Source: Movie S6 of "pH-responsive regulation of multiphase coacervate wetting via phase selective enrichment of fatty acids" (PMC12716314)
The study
The authors make synthetic, cell-free droplets from charged polymers as models of biomolecular condensates. Each multiphase droplet is prepared with an inner phase of PDDA/PAA and an outer phase of DEAE-dextran/PAA. They add fatty acids (linolenic or oleic acid), change the pH, and examine how the two liquid phases are arranged.

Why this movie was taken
It belongs to the experiments on repeated pH changes, here with 2.5 mM oleic acid. The sample starts at about pH 9 (9.3 in the main text), with the outer phase surrounding the inner droplets. Aliquots of 4 µL sodium carbonate buffer (pH 10, 50 mM) are added repeatedly to raise the pH locally; between additions, dissolving atmospheric CO2 lowers it. Brightfield, so no colour marks either phase. The first and last frames have an image on the left and black on the right; the purpose of the black area is not stated. "560 X" is playback speed (560 times real time), not magnification. No clock or scale bar is visible in those frames; frame interval is not given.

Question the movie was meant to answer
How, if at all, does the arrangement of the two phases change after each buffer addition and over the time that follows, and is the response the same each time?

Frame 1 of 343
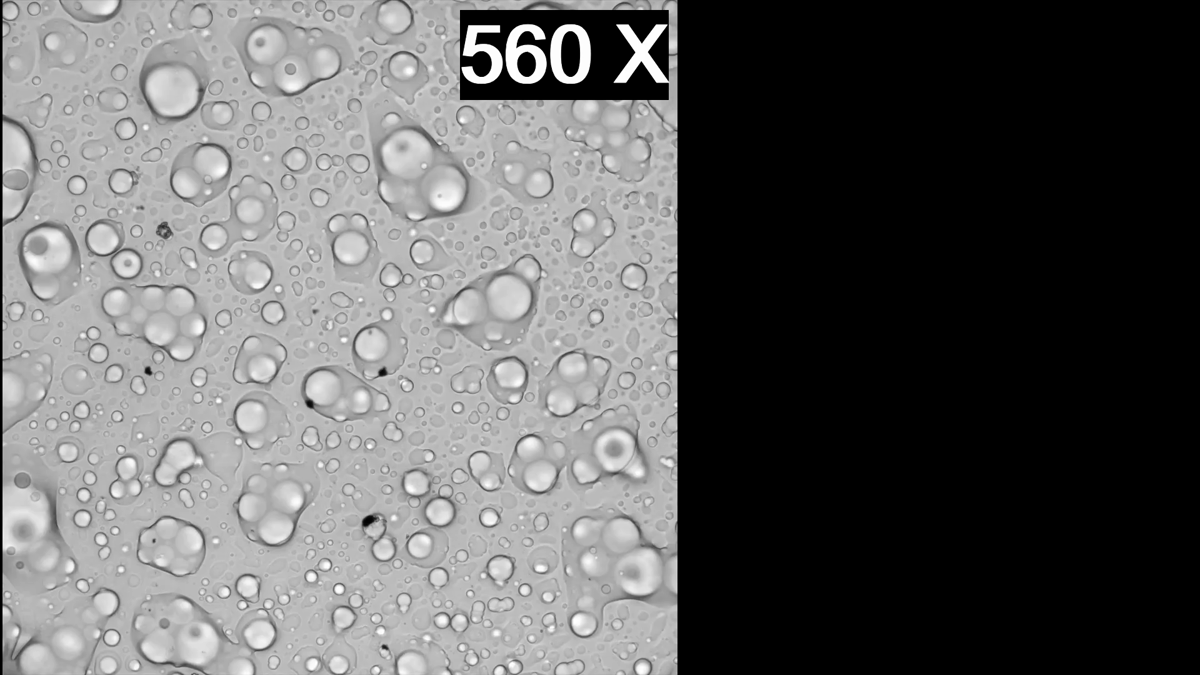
This is a cell-free model of a layered condensate. The polyanion PAA pairs with two different polycations, forming a PDDA-rich inner liquid and a DEAE-dextran-rich outer liquid that do not mix. Which liquid surrounds which depends on the balance of three interfacial tensions: inner–outer, inner–water and outer–water. Oleic acid makes that balance pH-sensitive, because raising the pH converts it to negatively charged oleate, which could bind the polycations or collect at interfaces, and acidification by CO2 reverses this. The buffer additions will test whether that chemistry can rearrange the phases, and do so repeatedly.

At the start, the outer phase mostly surrounds the inner one, as expected near pH 9. Rounded, strongly refracting droplets, presumably PDDA/PAA, sit singly or in clusters within fainter, irregular pools, presumably DEAE-dextran/PAA. Neighbouring inner droplets stay separate, so outer phase probably lies between them. One kidney-shaped body beside a pale pool is two inner droplets of unequal size, still divided by a faint line and probably held together by a thin shared coat. The pools' angular outlines suggest that they wet and pin to the glass. Engulfment is not uniform: many inner droplets bulge at the pool edge, where any covering layer must be thin. Some large inner droplets contain small inclusions, perhaps trapped dilute or outer phase. Brightfield alone cannot confirm these identities.

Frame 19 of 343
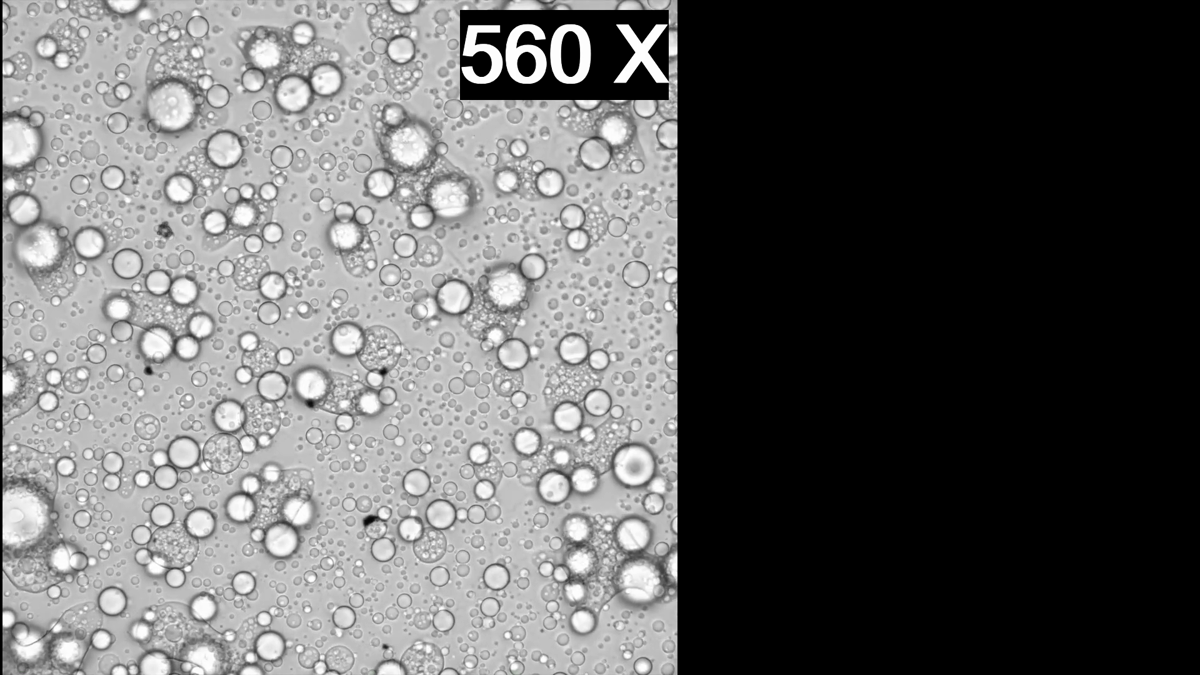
The layered droplets have come apart into partly separated neighbours, probably because the first buffer addition raised the pH, although no addition is visible. The change sweeps up through the field between about frames 2 and 5, roughly a frame or two from bottom to top, as expected if a high-pH front crosses the sample. Inner droplets round up and move to the edges of their pools, and the kidney-shaped pair separates into two spheres. Most now sit beside or against outer-phase pools, so full engulfment is no longer favoured. More oleate at interfaces or bound to the polycations could lower the inner–water tension relative to the others, though the added salt might contribute.

Fine droplets appear in the pools together with this dewetting, already at frame 3 in the first pools to respond, then coarsen slowly until the pools look foamy, while some pools round up. A shift in composition has probably made the outer phase demix internally; brightfield cannot say whether the new droplets are dilute phase or PDDA-rich liquid. Similar specks appear over the largest inner droplets. Sharp lines cross several inner droplets from about frames 7–10, probably the edges of outer phase still partly covering them. Exposed inner droplets mostly touch without fusing, so a charged oleate layer may be stabilising them.

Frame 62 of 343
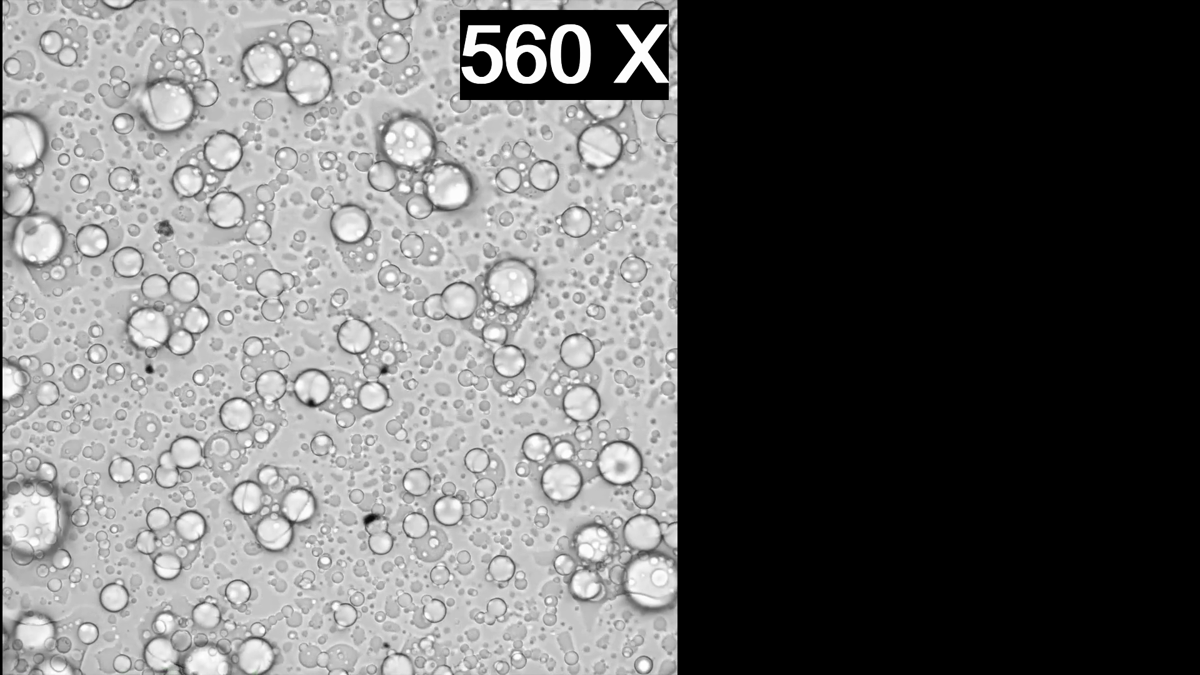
The outer phase is spreading again and the droplets are coarsening, a partial move back toward engulfment that probably reflects slow acidification by CO2. Until about frame 48 little happens beyond gradual coarsening of the foam. The pools then clear quickly, leaving smooth, flattened sheets with a few larger droplets. Small outer-phase droplets between them lose their round outlines, as if wetting the glass.

Inner droplets fuse, mostly between frames 54 and 58: the touching pair in the uppermost cluster becomes one, as do others, and inclusions in or over the largest droplets merge into fewer, bigger ones. Fusion weakens my earlier idea of a lasting stabilising layer; perhaps oleate is being protonated and that layer lost. The lines across inner droplets, present since soon after separation, become clearer and are seen on more of them as specks clear and rims soften, consistent with outer phase partly covering them. Most inner droplets still sit at sheet margins, so engulfment is incomplete. An unseen second addition could also contribute, but this response is opposite to the first separation.

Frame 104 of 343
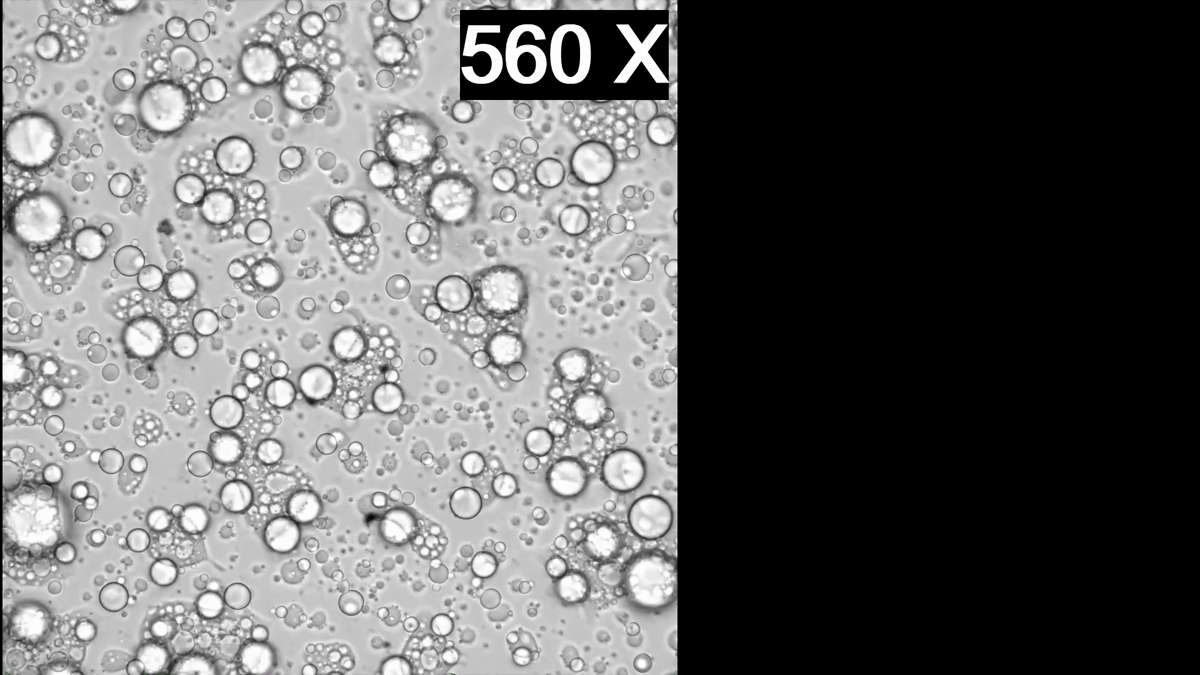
The layered arrangement is restored and then abruptly lost again, so the switch works at least twice. Up to about frame 86, outer phase spreads around the inner droplets: clusters are drawn together inside shared, smooth envelopes, and most of the lines crossing inner droplets disappear, as expected if they were edges of partial coverage. Several flat patches merge in the single step to frame 82, so some time may be missing there. The recovery probably reflects continuing CO2 acidification, with protonation of oleate tipping the tension balance back toward engulfment. Inner droplets pressed together, including the cluster of five, later separate intact, so outer-phase films probably kept them apart.

Between about frames 87 and 91 the inner droplets round up and leave their envelopes, again starting at the bottom of the field and reaching the top one to two frames later. A second buffer addition, arriving as a high-pH front from the same side, is the likely cause, which argues against one having driven the preceding recovery. Fine droplets appear in the pools as they dewet and coarsen into foam by frame 104, while the flat patches between clusters shrink and round up, suggesting weaker glass wetting. Lines return on some inner droplets, so residual partial coverage is likely.

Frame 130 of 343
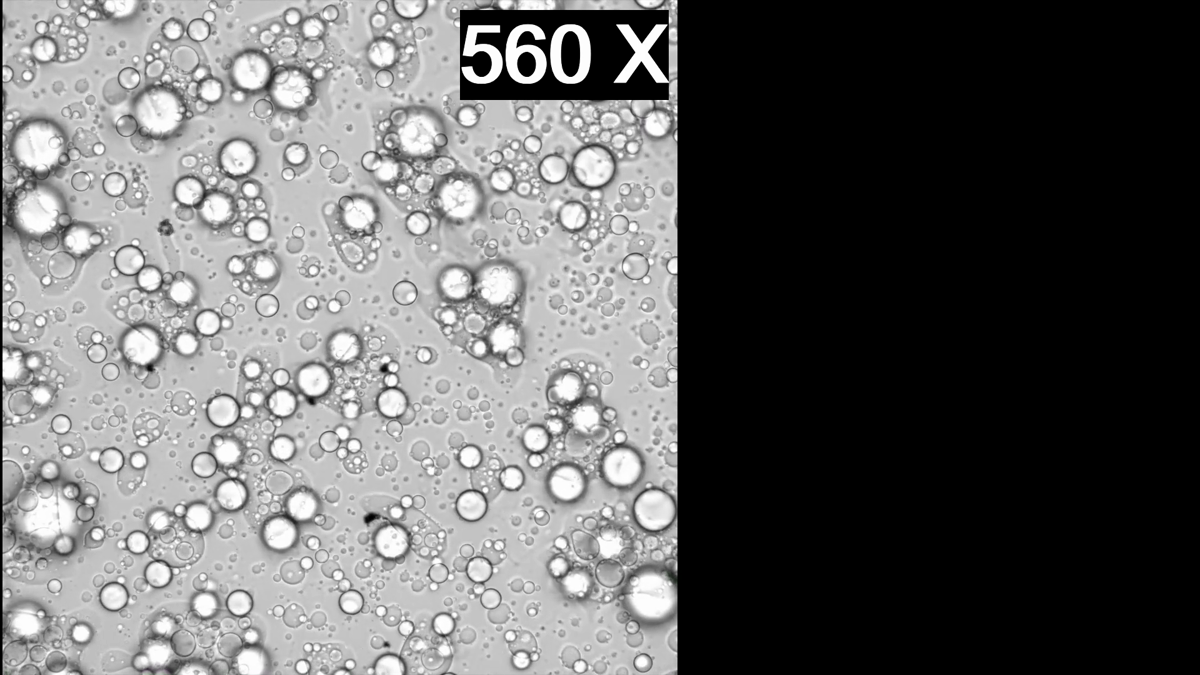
The second cycle stays in its separated state while the foam inside the outer phase coarsens; neither spreading nor engulfment has clearly begun. The pools keep nearly the same footprint from frame 104 to 130. Their margins, including that of the pool lying between two inner droplets, look sharper after about frame 109, but a brief focus change occurs then and those margins were already there, so they are not evidence of renewed wetting. If CO2 is acidifying the sample, it has not yet shifted the tension balance enough to move the interfaces.

Coarsening continues throughout. Fine droplets in the pools give way to fewer, larger ones, and sizeable pale bodies gather around or over the largest inner droplets. Their paleness suggests trapped dilute phase, although brightfield cannot exclude polymer-rich liquid. Coalescence is the likely route, but ripening could contribute.

Most inner droplets stay at pool margins, and touching pairs remain unfused. Lines still cross many of them, so partial coverage probably persists. The sequence broadly repeats the first cycle, which also paused for tens of frames; pools cleared there roughly 45–60 frames after separation, so this one may still be short of that step.

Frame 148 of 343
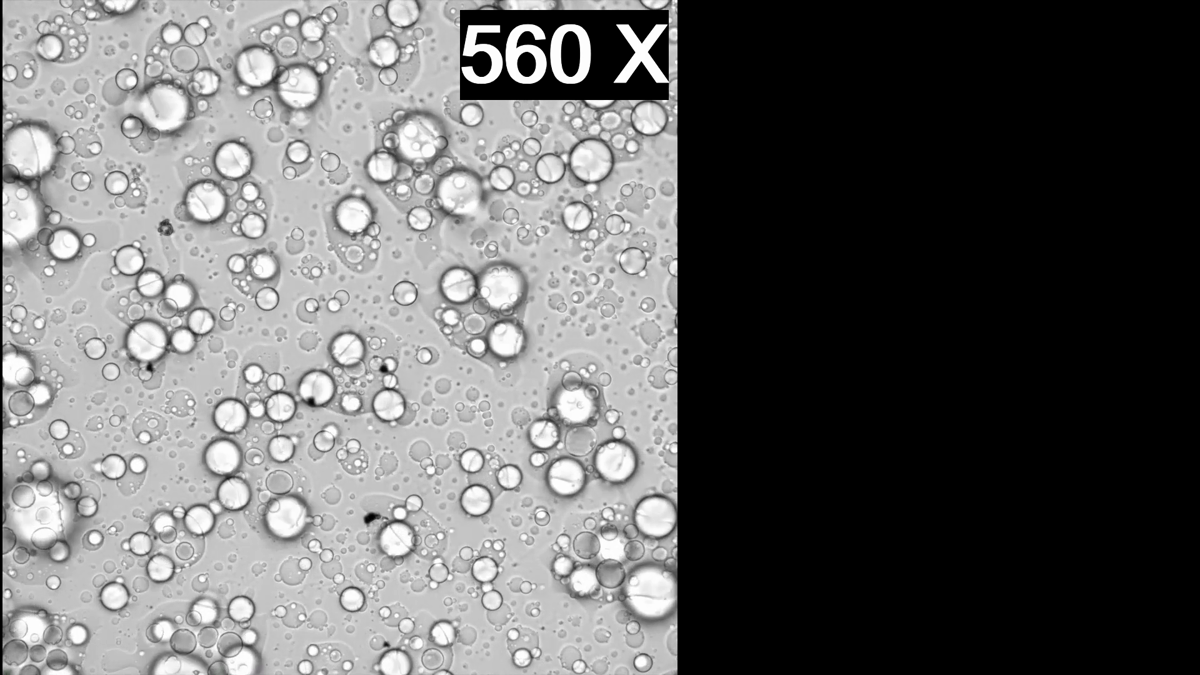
The second cycle has reached the fusion and clearing stage, repeating the partial recovery of the first at a similar delay, about 45–60 frames after separation. CO2-driven protonation of oleate is the likely cause, weakening whatever charged layer kept the inner droplets apart. Touching inner droplets merge one pair at a time: in the right-hand cluster by about frame 136, then in the left-centre pool and the central chain by frame 145, and below that chain by frame 148. Each product is already round. Other touching pairs persist, so film drainage probably still limits fusion.

Pools lose much of their foam and become smoother. In the pool below the two large left-edge droplets, a pale body shrinks and vanishes by frame 139 while the sheet broadens. Loss of its contents to the surroundings would fit dilute phase, but is not proof. Sharp lines cross many inner droplets, including newly fused ones, consistent with partial outer-phase coverage. Most still sit at pool margins, so engulfment remains incomplete.

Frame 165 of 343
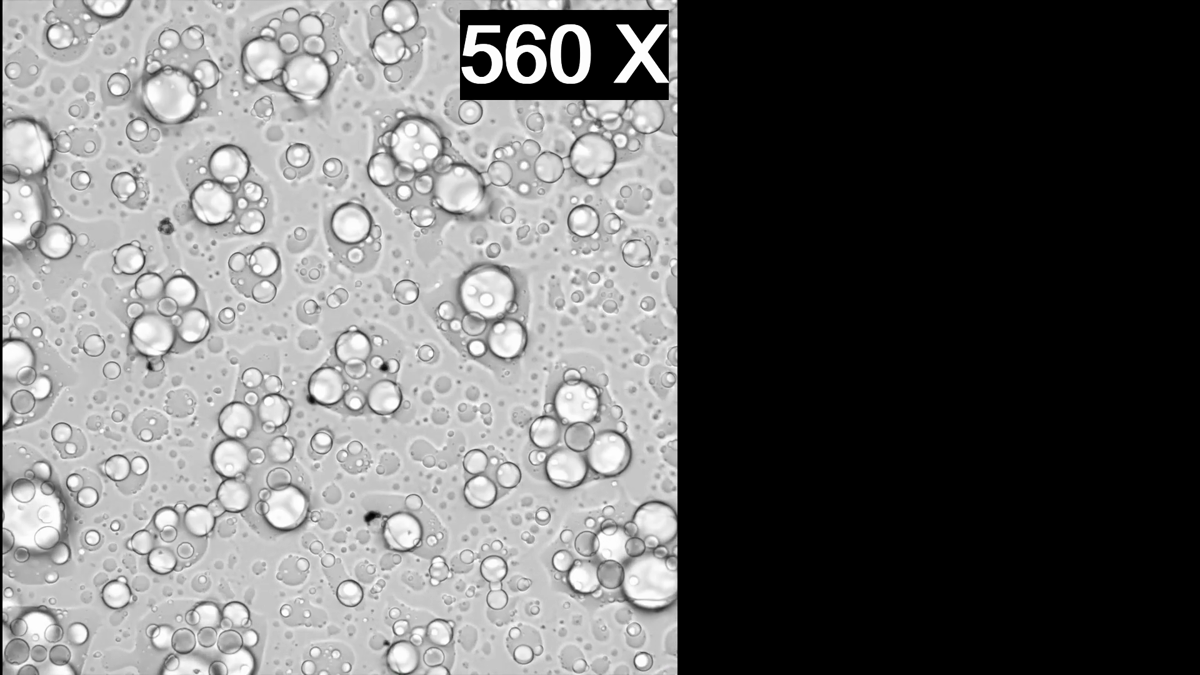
The second cycle is now restoring engulfment: the outer phase climbs over the inner droplets, about 60–80 frames after separation, much as in the first cycle. The lines crossing many inner droplets shift toward their rims and mostly vanish between frames 154 and 165, strengthening the view that they are contact lines swept along as coverage grows. CO2-driven protonation of oleate probably continues to tip the tension balance this way. As the outer phase spreads, capillary forces draw neighbours together, and the left-centre cluster and the central trio become more compact within shared envelopes. Coverage is not uniform: lines persist on large droplets at the left edge and lower right.

Fusion continues early in the interval. A pair in the right-centre cluster is caught as a dumbbell at frame 151 and is round by 154, showing liquid relaxation within a few frames; a left-centre pair also merges by 151. Many neighbours then stay separate despite crowding, perhaps because outer-phase films now lie between them.

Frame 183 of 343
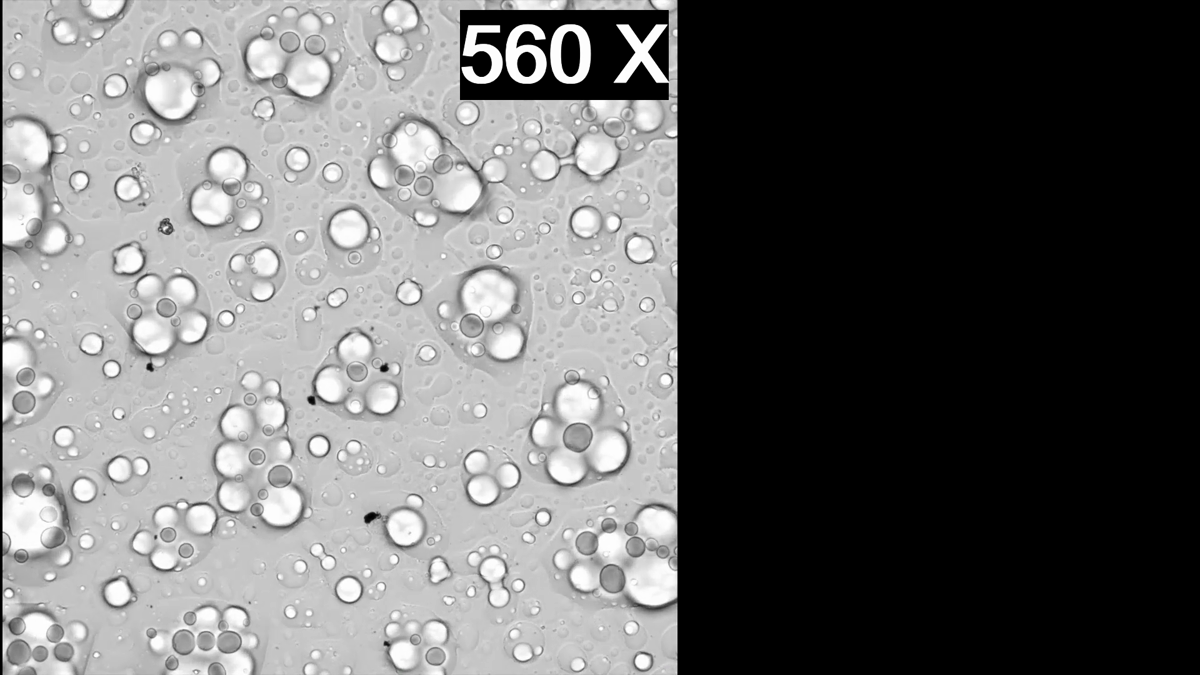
Engulfment is now nearly restored, with outer phase covering inner droplets that were only partly wrapped before. Their sharp dark rims soften, as expected if outer phase replaces water around them and reduces the refractive-index step, although a focus change could contribute. The lines on the large left-edge and lower-right droplets are gone by frame 183, consistent with completed coverage. The central chain tightens within a smoother shared envelope, yet most of its inner droplets stay distinct.

Between clusters, the small outer-phase patches lose contrast, first in the lower part of the field by about frame 174, then progressively higher. Some may be flattening as the outer phase wets the glass better, but many keep the same position and outline as they pale, while droplets brighten. A gradual focus change across the field could explain that, so the fading does not show that they dissolve.

Round bodies between inner droplets darken while the inner phase stays bright. They therefore differ from it in refractive index or height, but contrast that varies with focus cannot tell trapped dilute phase from another liquid. No new separation occurs, so CO2-driven recovery probably continues.

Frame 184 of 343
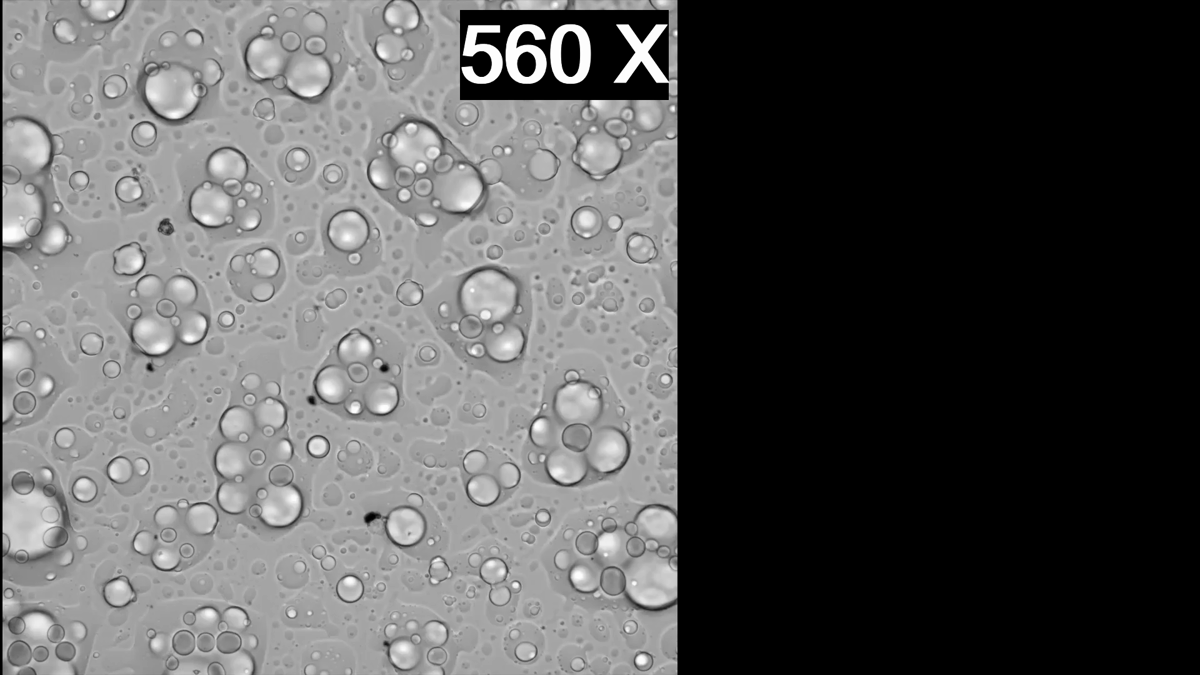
The layered arrangement persists, but the outer phase has spread further than in earlier single-frame steps, so the recording was probably interrupted here and some recovery time may be missing. One isolated patch of outer phase has joined the sheet of a neighbouring cluster, and specks lower in the field now form a continuous patch, consistent with continued wetting of the glass. Inner droplets keep their neighbours and stay within shared envelopes. Many small patches that had paled are clearly visible again in their old places, so they had not dissolved.

The thin liquid bridge joining a small inner droplet to the large one at upper right is broken, leaving small caps where its ends were attached. The bridge was probably outer phase, and capillary pinch-off would explain its loss; a changing interfacial tension or a brief flow could have triggered it.

The whole field dims evenly, by about 17%, and refracts differently while staying in register. That fits an illumination or focus change, perhaps made while buffer was added, but it is not itself evidence of a pH rise: separation and foam have not appeared.

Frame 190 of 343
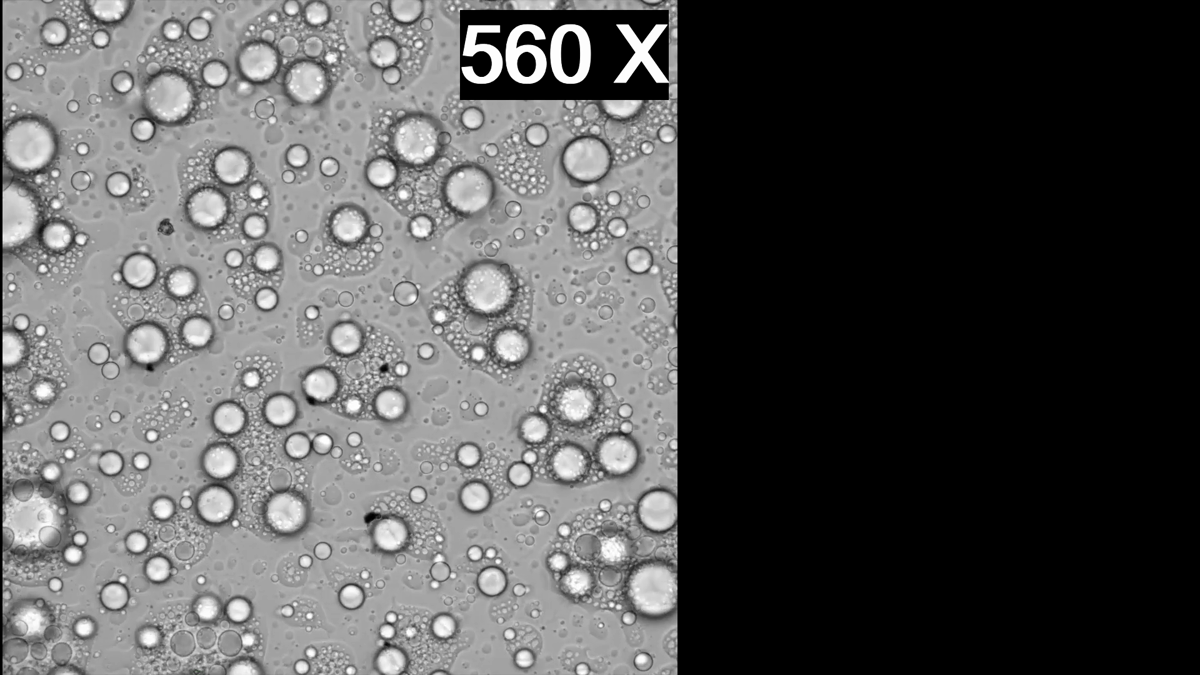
The layered arrangement comes apart for a third time, so another buffer addition has probably raised the pH, perhaps during the interruption suspected at frame 184. Inner droplets round up, regain dark rims as water replaces outer phase around them, and move to the pool margins, mostly by frame 188. The response starts in the lower part of the field at frame 185 and reaches the upper left one to two frames later, the same direction as in the first two separations, as expected if a high-pH front crosses the sample.

Fine droplets appear in the outer phase almost together with this dewetting and thicken into foam by frame 190, while pools keep their angular, glass-pinned outlines. The larger round bodies stay smooth inside the foam, so they are probably not outer phase; trapped dilute phase remains likely.

Two fusions occur mid-separation, at upper right and at the base of the central chain, each nearly round within about a frame. Raised pH therefore does not block fusion at once; perhaps a stabilising oleate layer needs time to form.

